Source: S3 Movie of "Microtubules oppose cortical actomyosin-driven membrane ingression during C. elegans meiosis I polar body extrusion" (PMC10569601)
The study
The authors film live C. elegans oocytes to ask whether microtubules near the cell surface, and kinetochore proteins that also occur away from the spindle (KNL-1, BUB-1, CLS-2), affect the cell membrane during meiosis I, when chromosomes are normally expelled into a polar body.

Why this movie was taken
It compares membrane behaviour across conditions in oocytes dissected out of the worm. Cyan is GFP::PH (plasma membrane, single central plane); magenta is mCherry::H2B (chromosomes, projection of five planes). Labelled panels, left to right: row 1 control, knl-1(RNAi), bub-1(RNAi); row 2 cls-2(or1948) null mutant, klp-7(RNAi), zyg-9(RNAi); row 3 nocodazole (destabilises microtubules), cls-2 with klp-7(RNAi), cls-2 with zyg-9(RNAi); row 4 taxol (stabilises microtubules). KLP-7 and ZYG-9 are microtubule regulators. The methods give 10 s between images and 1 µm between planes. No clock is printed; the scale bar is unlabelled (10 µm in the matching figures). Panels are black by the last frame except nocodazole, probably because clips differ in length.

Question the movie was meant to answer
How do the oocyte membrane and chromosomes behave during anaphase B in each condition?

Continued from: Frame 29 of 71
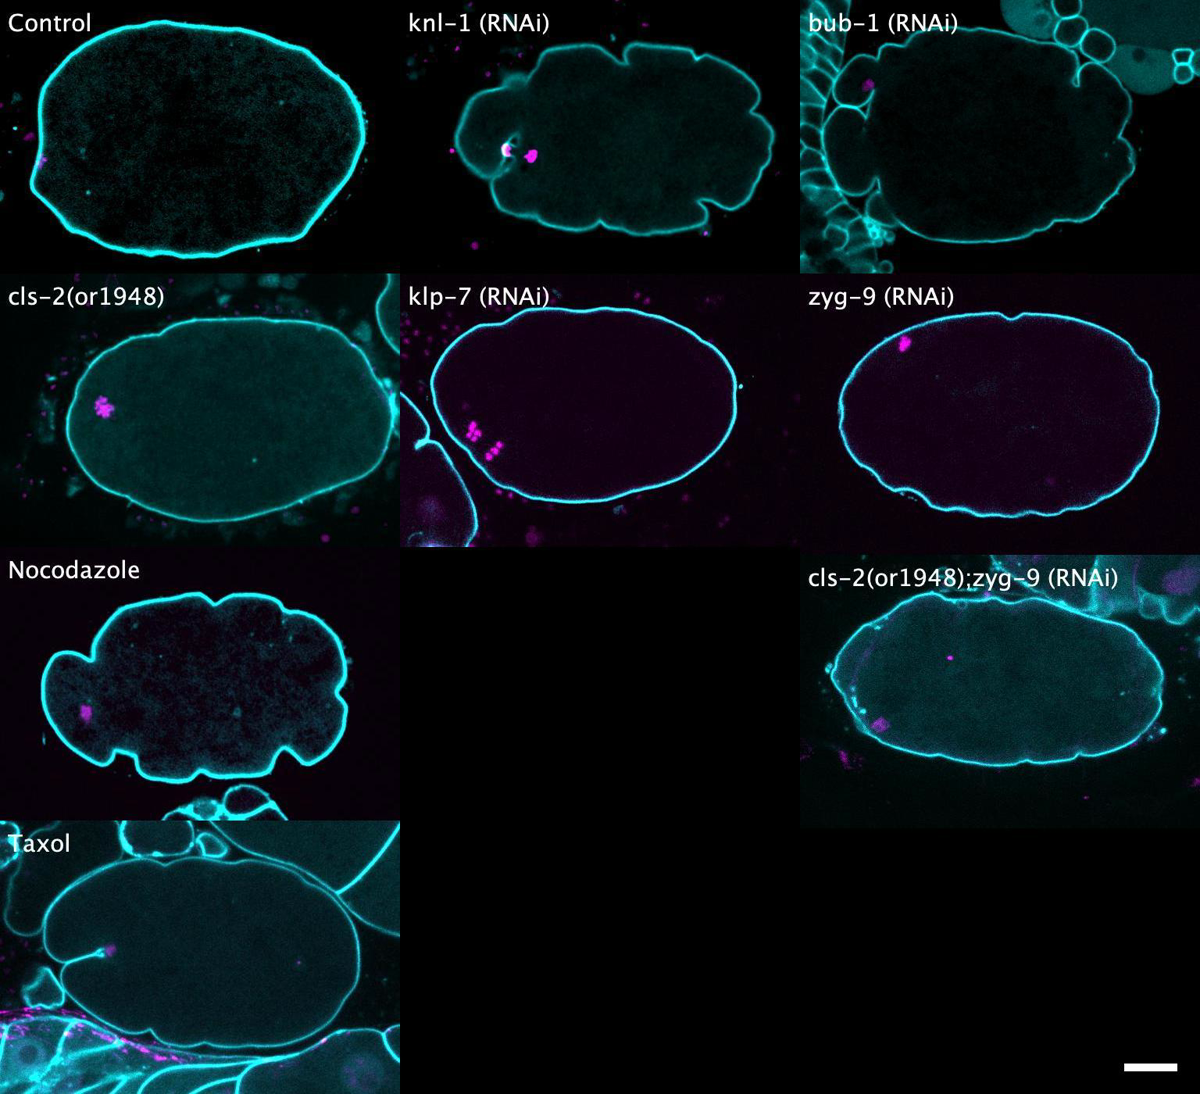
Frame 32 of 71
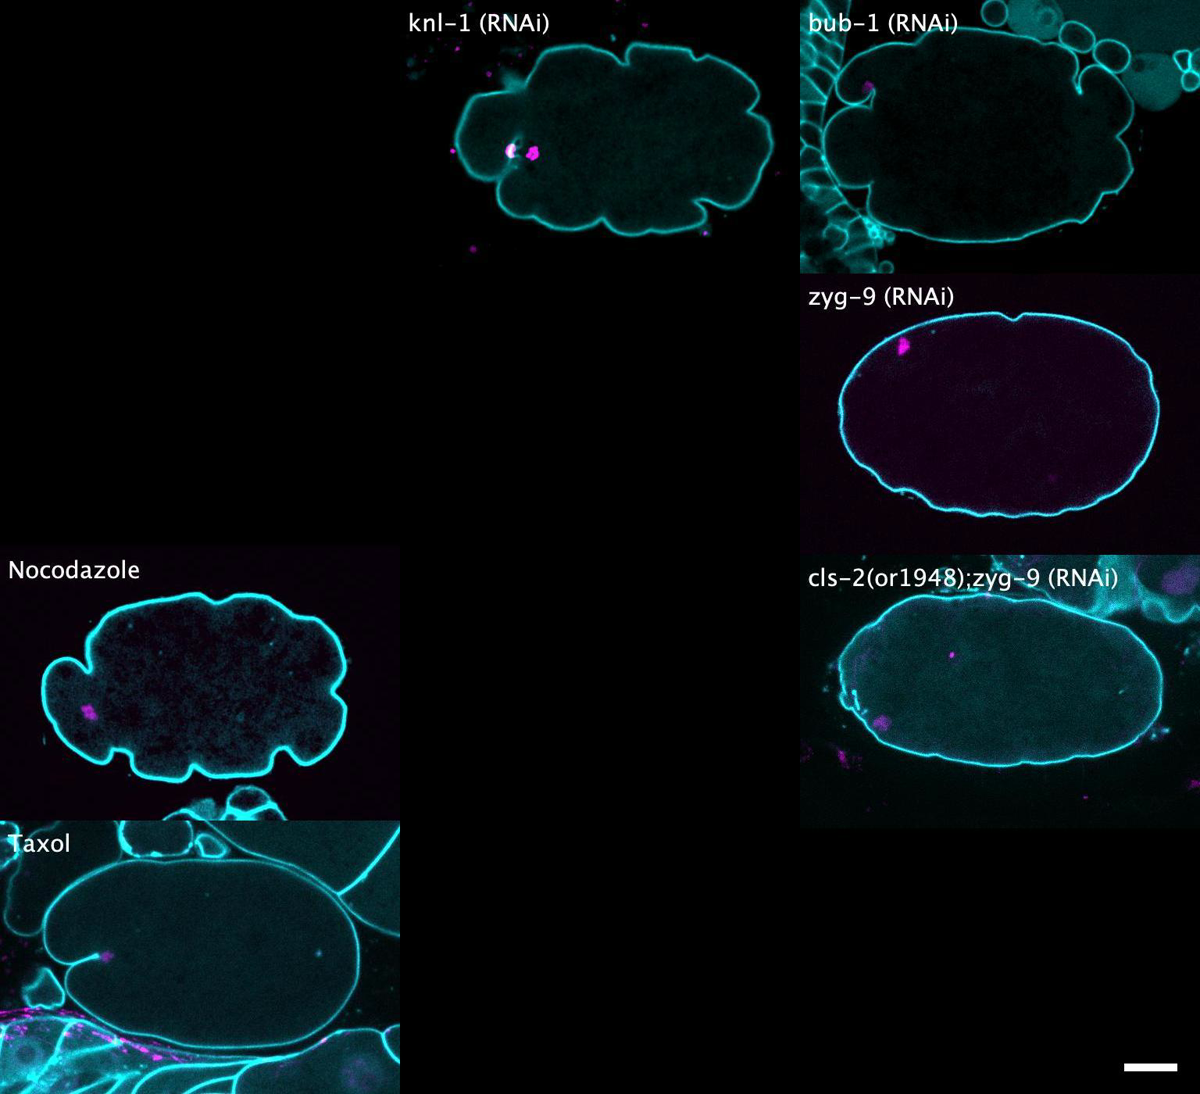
Contractility now persists only in some conditions, both beside chromosomes and far from them. In taxol, the last ripple along the side smooths out and the mouth of the ingression widens, yet its tip still contacts the remaining chromosome set. Global tension is probably fading there while local contraction or adhesion holds that site.

bub-1 oocytes remain contractile over much of their surface. The furrow that had already reached the chromosomes now ends in a hooked tip beside them, next to a broad lobe on the spindle side, while bulges at the far end keep changing shape. The chromosomes stay as one visible mass, so reaching them does not yet mean extrusion. In knl-1, membrane still hugs the outer set beside the separate inner set, with the cortex still scalloped. Nocodazole's chromosome-containing lobe holds without being pinched off, and its other furrows persist.

In cls-2;zyg-9, the pointed spindle end rounds up, leaving only small folds; zyg-9 alone is almost unchanged. The control clip has ended with its outer set still outside the membrane, which supports extrusion. The cls-2 clip ended with its chromosomes more dispersed but still inside, supporting failed extrusion.

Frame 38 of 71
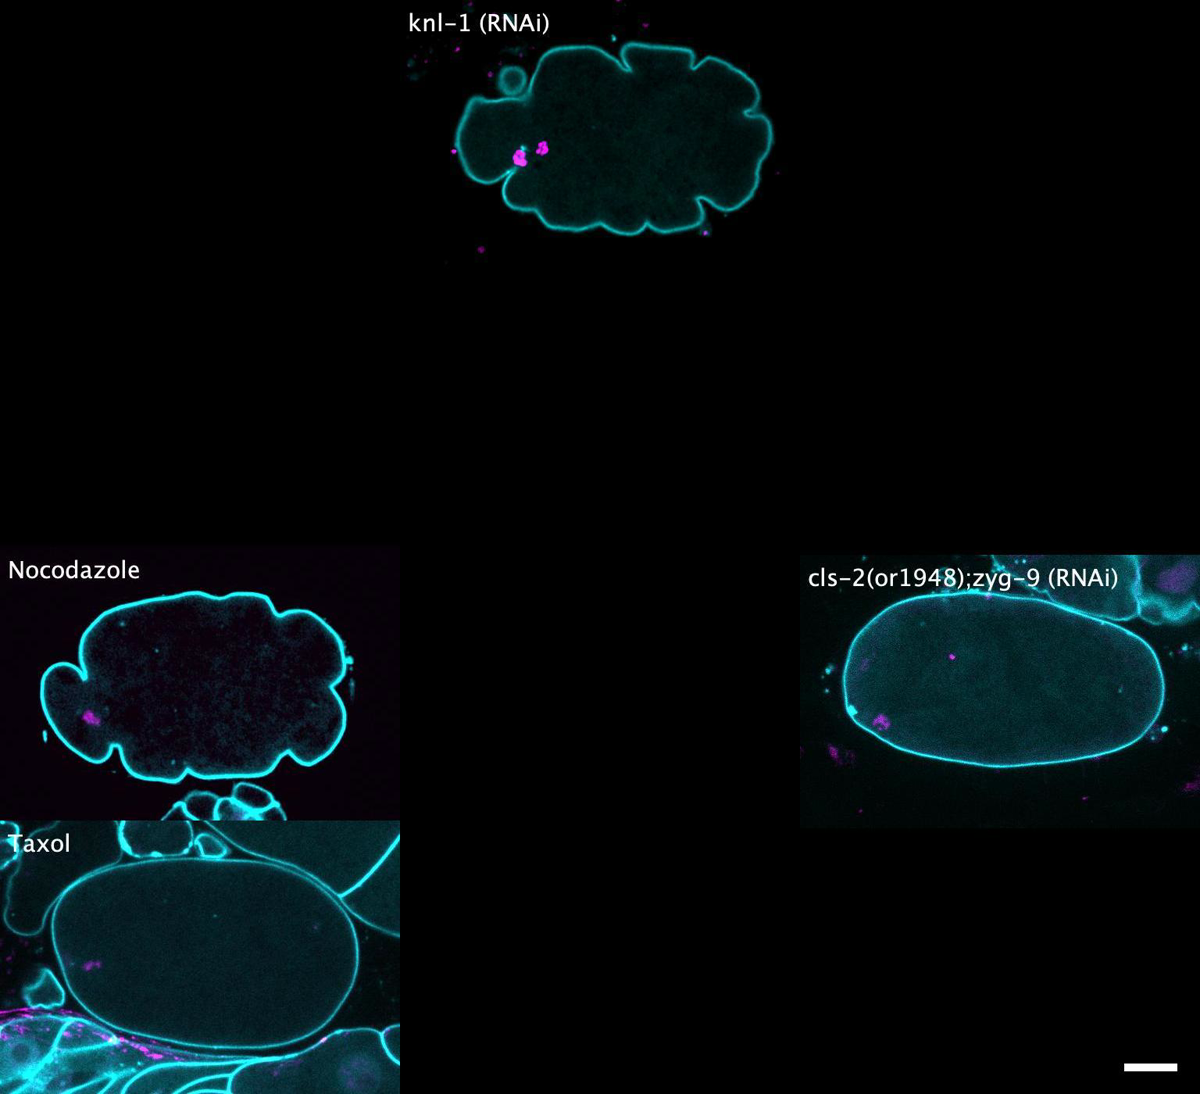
Even furrows that reached chromosomes are now letting go, so contact alone does not commit the cortex to extrusion. In taxol, the ingression shortens over about 40 s and then largely vanishes within one 10 s step. Its remaining chromosome set stays inside and loosens into small bodies, so the local hold I proposed was only temporary. A small membrane dot and then a faint histone haze lie just under the relaxed cortex, possibly remnants of the outer set, which is otherwise unaccounted for.

bub-1 follows a similar course: its deep spindle-end furrow shortens to a shallow dent, and the compact chromosome mass is clearly inside, away from that dent, when the clip ends. cls-2;zyg-9 becomes smooth apart from a small membrane knot beside its retained chromosomes. zyg-9 ends with shallow ripples and loosened chromosomes inside, probably as meiosis advances without extrusion.

In knl-1, both sets loosen and the membrane seen around the outer set shrinks to small spots. This weakens the internal polar-body reading, although the membrane may have left the plane. knl-1 and nocodazole still furrow. Nocodazole's persistence makes it unlikely that an intact spindle is needed to sustain contractility.

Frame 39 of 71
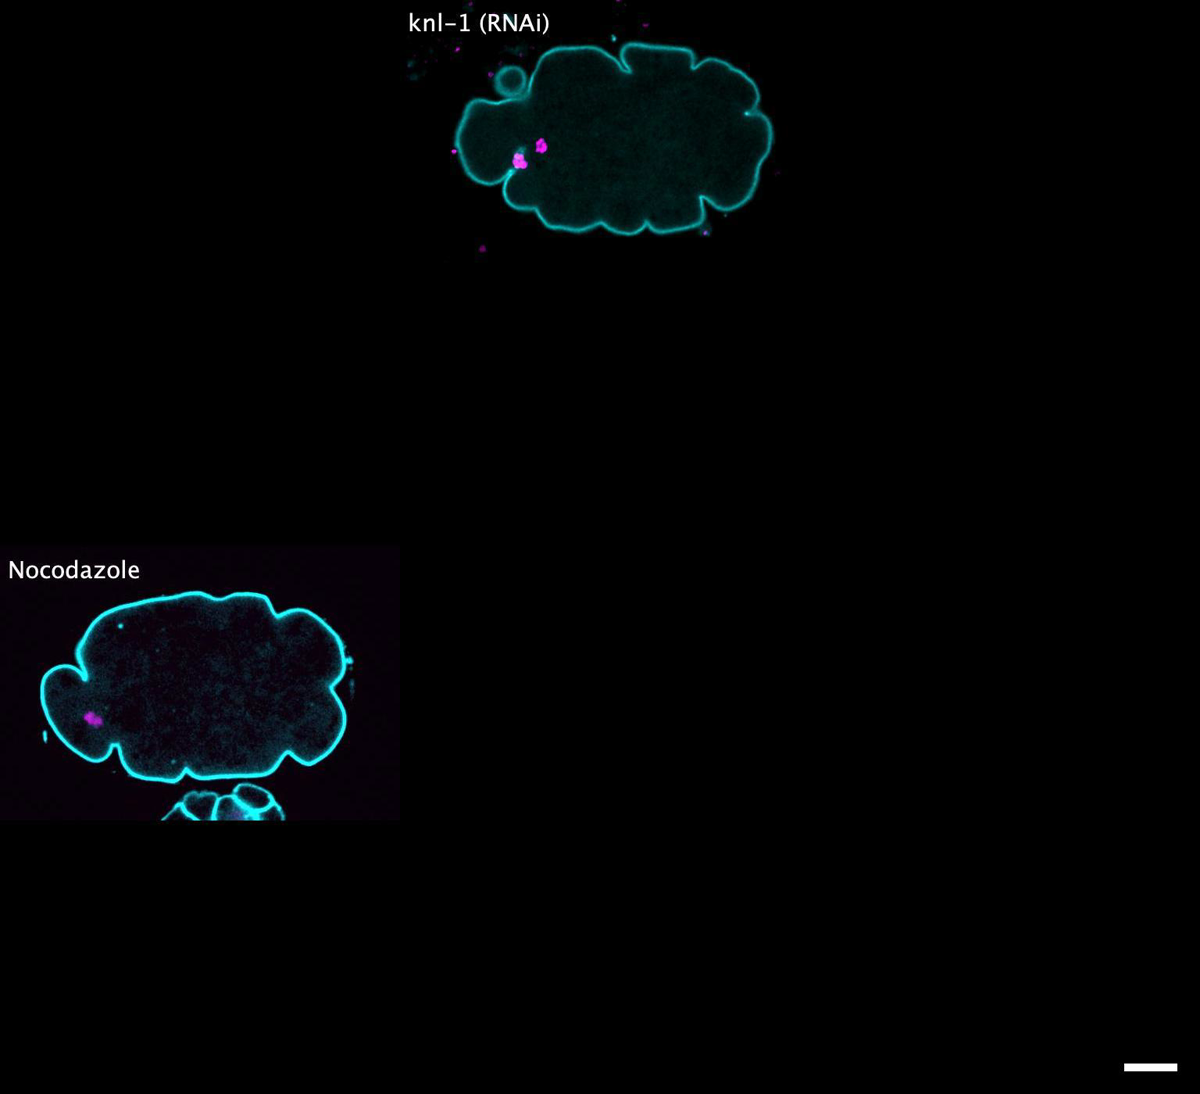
The two oocytes still recorded remain contractile but gain no ground in this 10 s step, so their furrows are being held rather than completing or releasing. In knl-1(RNAi), the outer chromosome set stays at the tip of the side furrow, with the inner set a short distance deeper, and the scalloped cortex barely changes. The membrane signal by the outer set still does not show a closed polar body. In nocodazole, the lobe holding the chromosomes keeps its wide connection to the rest of the cell.

The taxol and cls-2;zyg-9 clips have ended, both with a smooth cortex. cls-2;zyg-9 keeps its chromosomes inside, which supports failed extrusion within the recorded time. Taxol clearly keeps one set inside, but the fate of its other set remains open. The cls-2;zyg-9 chromatin was last seen as a loose cluster beside the membrane knot, with a separate spot deeper in the cytoplasm that could be a stray chromosome or sperm DNA. Because clips may start at different stages, longer furrowing in the remaining two cannot be read as slower relaxation.

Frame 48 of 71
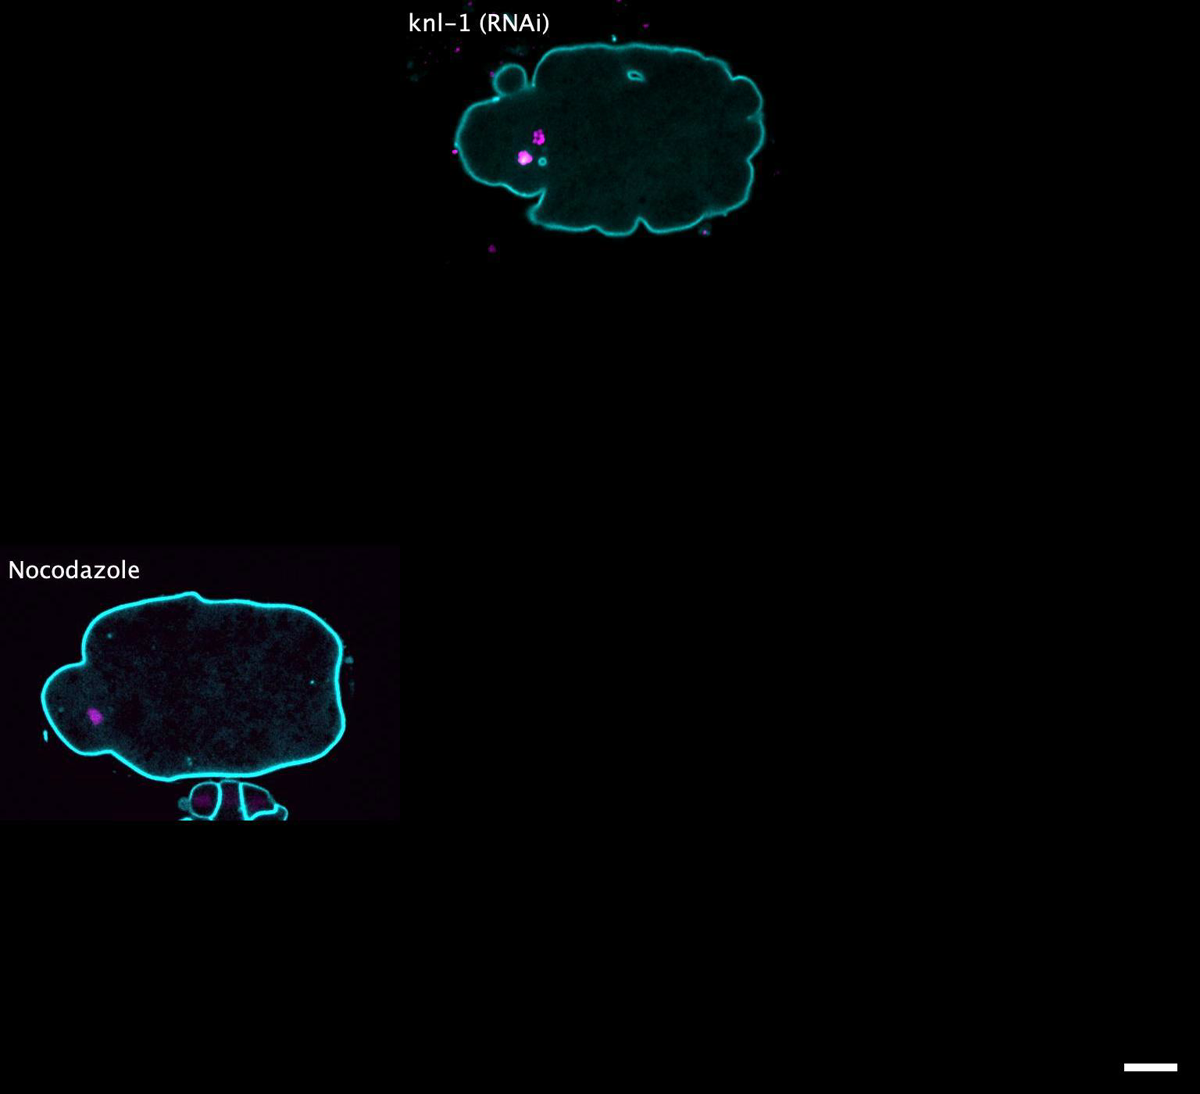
Contractility is now ending in nocodazole as well, so cortical relaxation, like furrowing, probably does not need an intact spindle. Its side furrows flatten progressively over about 90 s, and the cleft at the far end opens late, within about 20 s. The chromosome-containing lobe is the last strong bulge, but its neck becomes shallower and its compact chromatin stays just inside, continuous with the rest of the cytoplasm. Extrusion is therefore probably failing.

knl-1 relaxes unevenly, with small scallops persisting or re-forming at its far end. One deep side furrow gives way to a smooth cortex, leaving a closed membrane loop just beneath it. Its tip may have pinched off inside, or the loop may be a slice through a fold still connected out of plane. A rounded lobe on the shoulder nearest the chromosomes supports that caution: it looks detached at first, opens at its neck onto the cytoplasm, then looks closed again.

The furrow at its chromosomes also retreats, leaving both sets inside and somewhat closer together. Membrane signal over the outer set becomes strong, several times that over the inner set, and a small ring sits beside it. These may be furrow remnants, but membrane wrapped around the outer set, as in an internalised polar body, also fits.

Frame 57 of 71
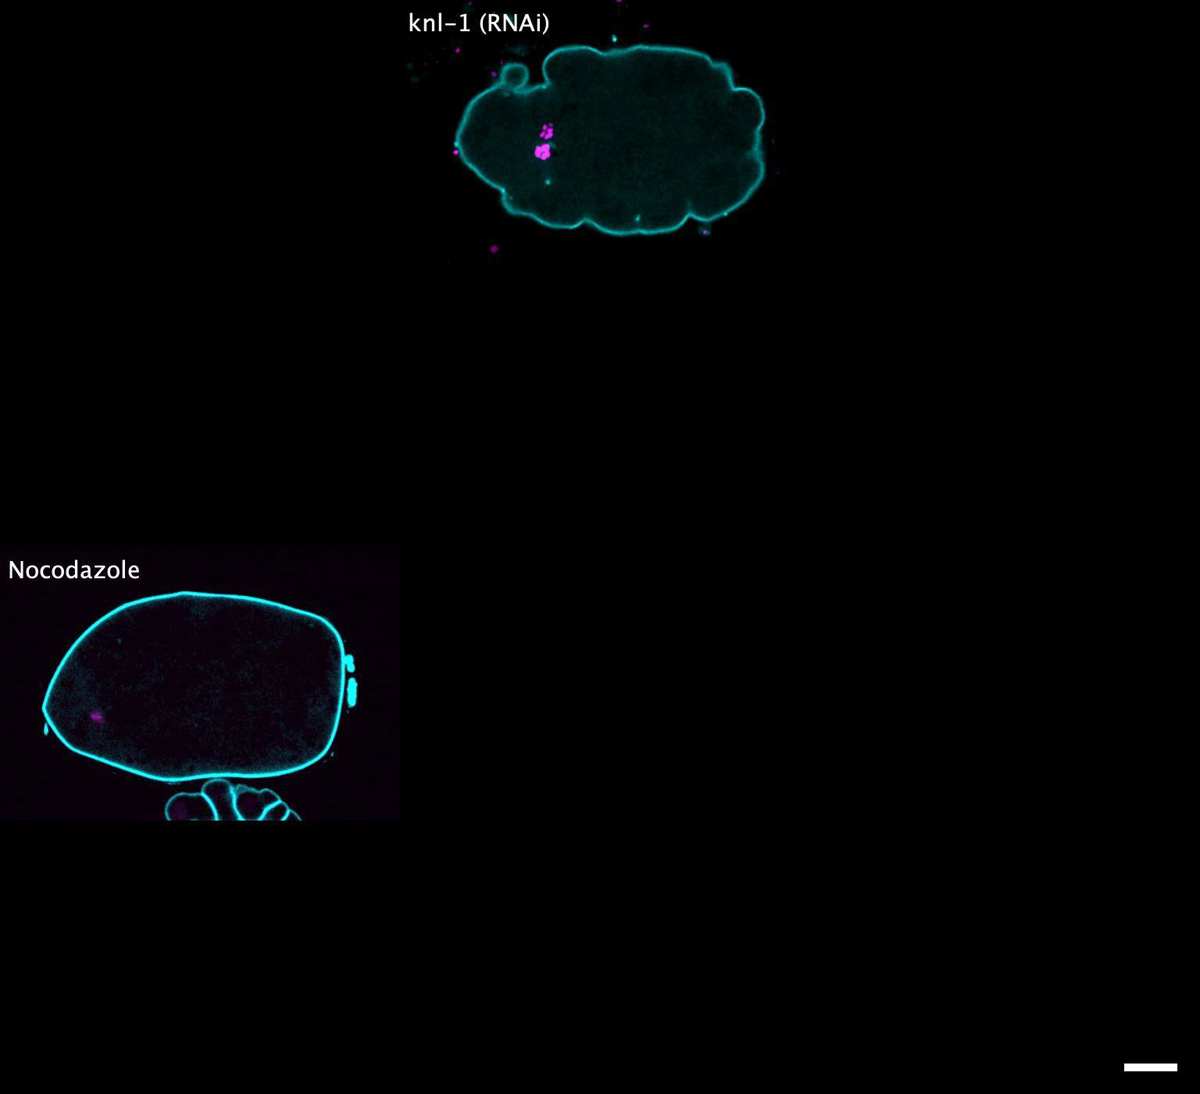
The nocodazole oocyte relaxes to an almost smooth outline without extrusion. The neck of its last lobe opens over about 50 s, turning the lobe into the tapered end of the cell, while its compact chromatin stays nearly in place inside. The lobe was therefore probably held out by cortical tension and never sealed. The chromatin signal drops by about a third within 20 s, as material just outside the cell abruptly brightens into view. A focal shift is thus the likely cause, rather than chromosome loss.

knl-1 is still contractile. Its deep side furrow near the chromosomes opens within 20–30 s, leaving small rings of membrane at its former tip, but new scallops form along that side and a far-end bulge constricts briefly, then reopens. The outer chromosome set moves about 4 µm inward and closes on the inner one, yet the two remain distinct, so segregation has held without visible expulsion. The inner set loosens into small bodies while the outer stays compact. Membrane signal over the outer set halves but is still well above that over the inner set, so partial wrapping, or an internalised polar body, stays possible. The isolated loop also shrinks and disappears, through collapse, membrane uptake or drift out of plane.

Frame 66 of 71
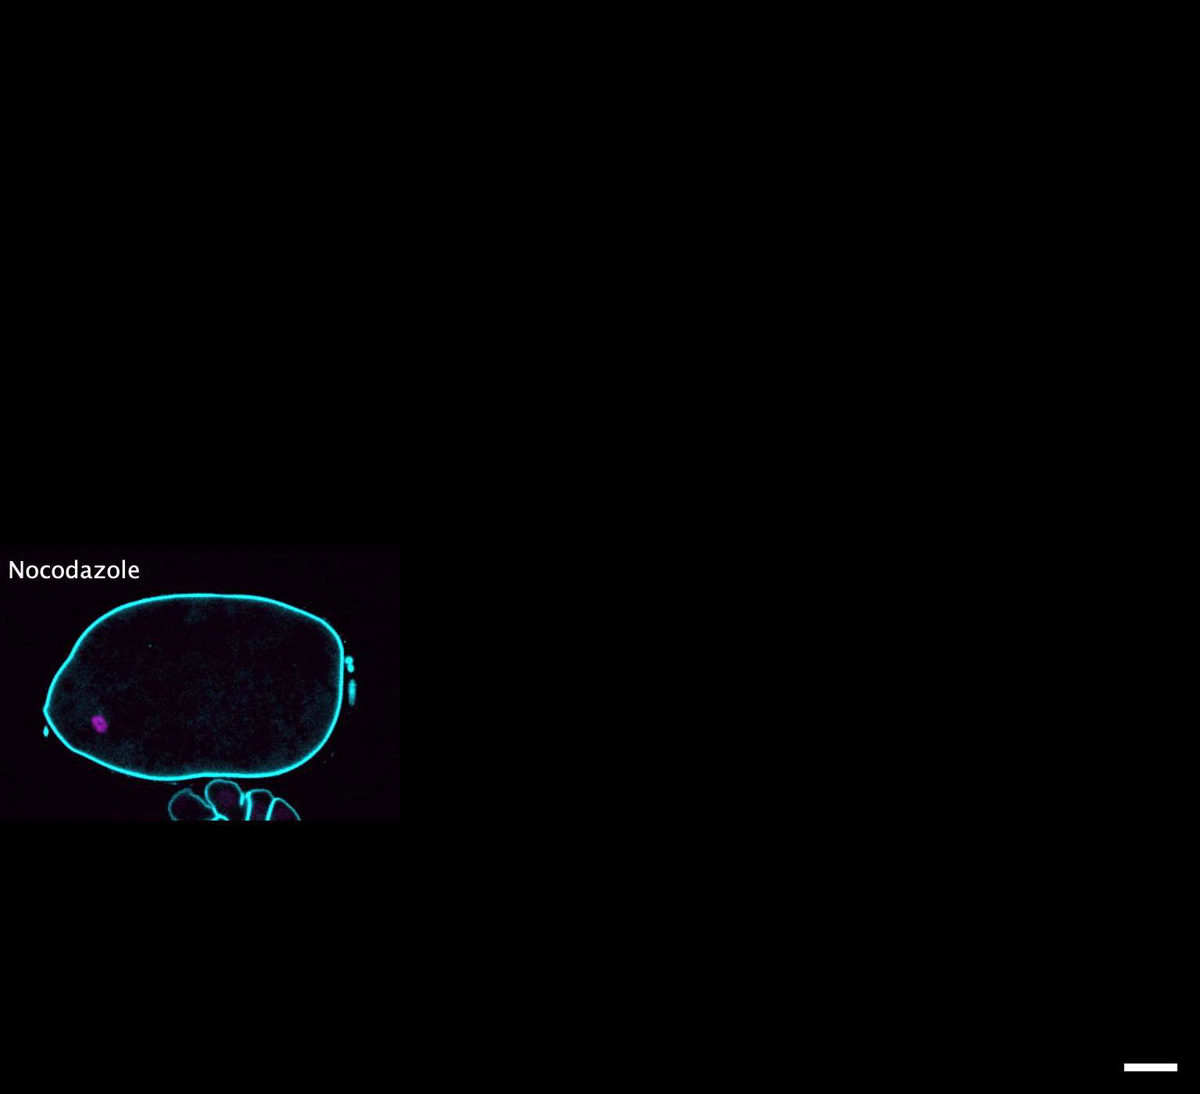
The knl-1(RNAi) oocyte is still contractile when its clip ends, so its cortex was not recorded to full relaxation. Over about 80 s, a furrow on one side and another at the far end deepen into sharp notches, and scallops sharpen along the side near the chromosomes. Actomyosin is therefore probably still pulling inward at scattered sites, none of which reaches the chromosomes. Both sets lie beneath the cortex and remain distinct, one compact and the other a looser group of small bodies, supporting segregation without expulsion in the recorded period. A weak membrane signal still covers the compact outer set, so it may be partly wrapped in membrane inside the oocyte, which could also be why it has not loosened. The membrane rings left at the former furrow tip disappear, through collapse, uptake or loss from the plane.

The nocodazole oocyte stays almost smooth, with only a slight dent beside its tapered end, too shallow to count as renewed furrowing. Its chromatin signal recovers as a compact spot at nearly the same place inside, as expected if the earlier dimming came mainly from focus, although recondensation could contribute.

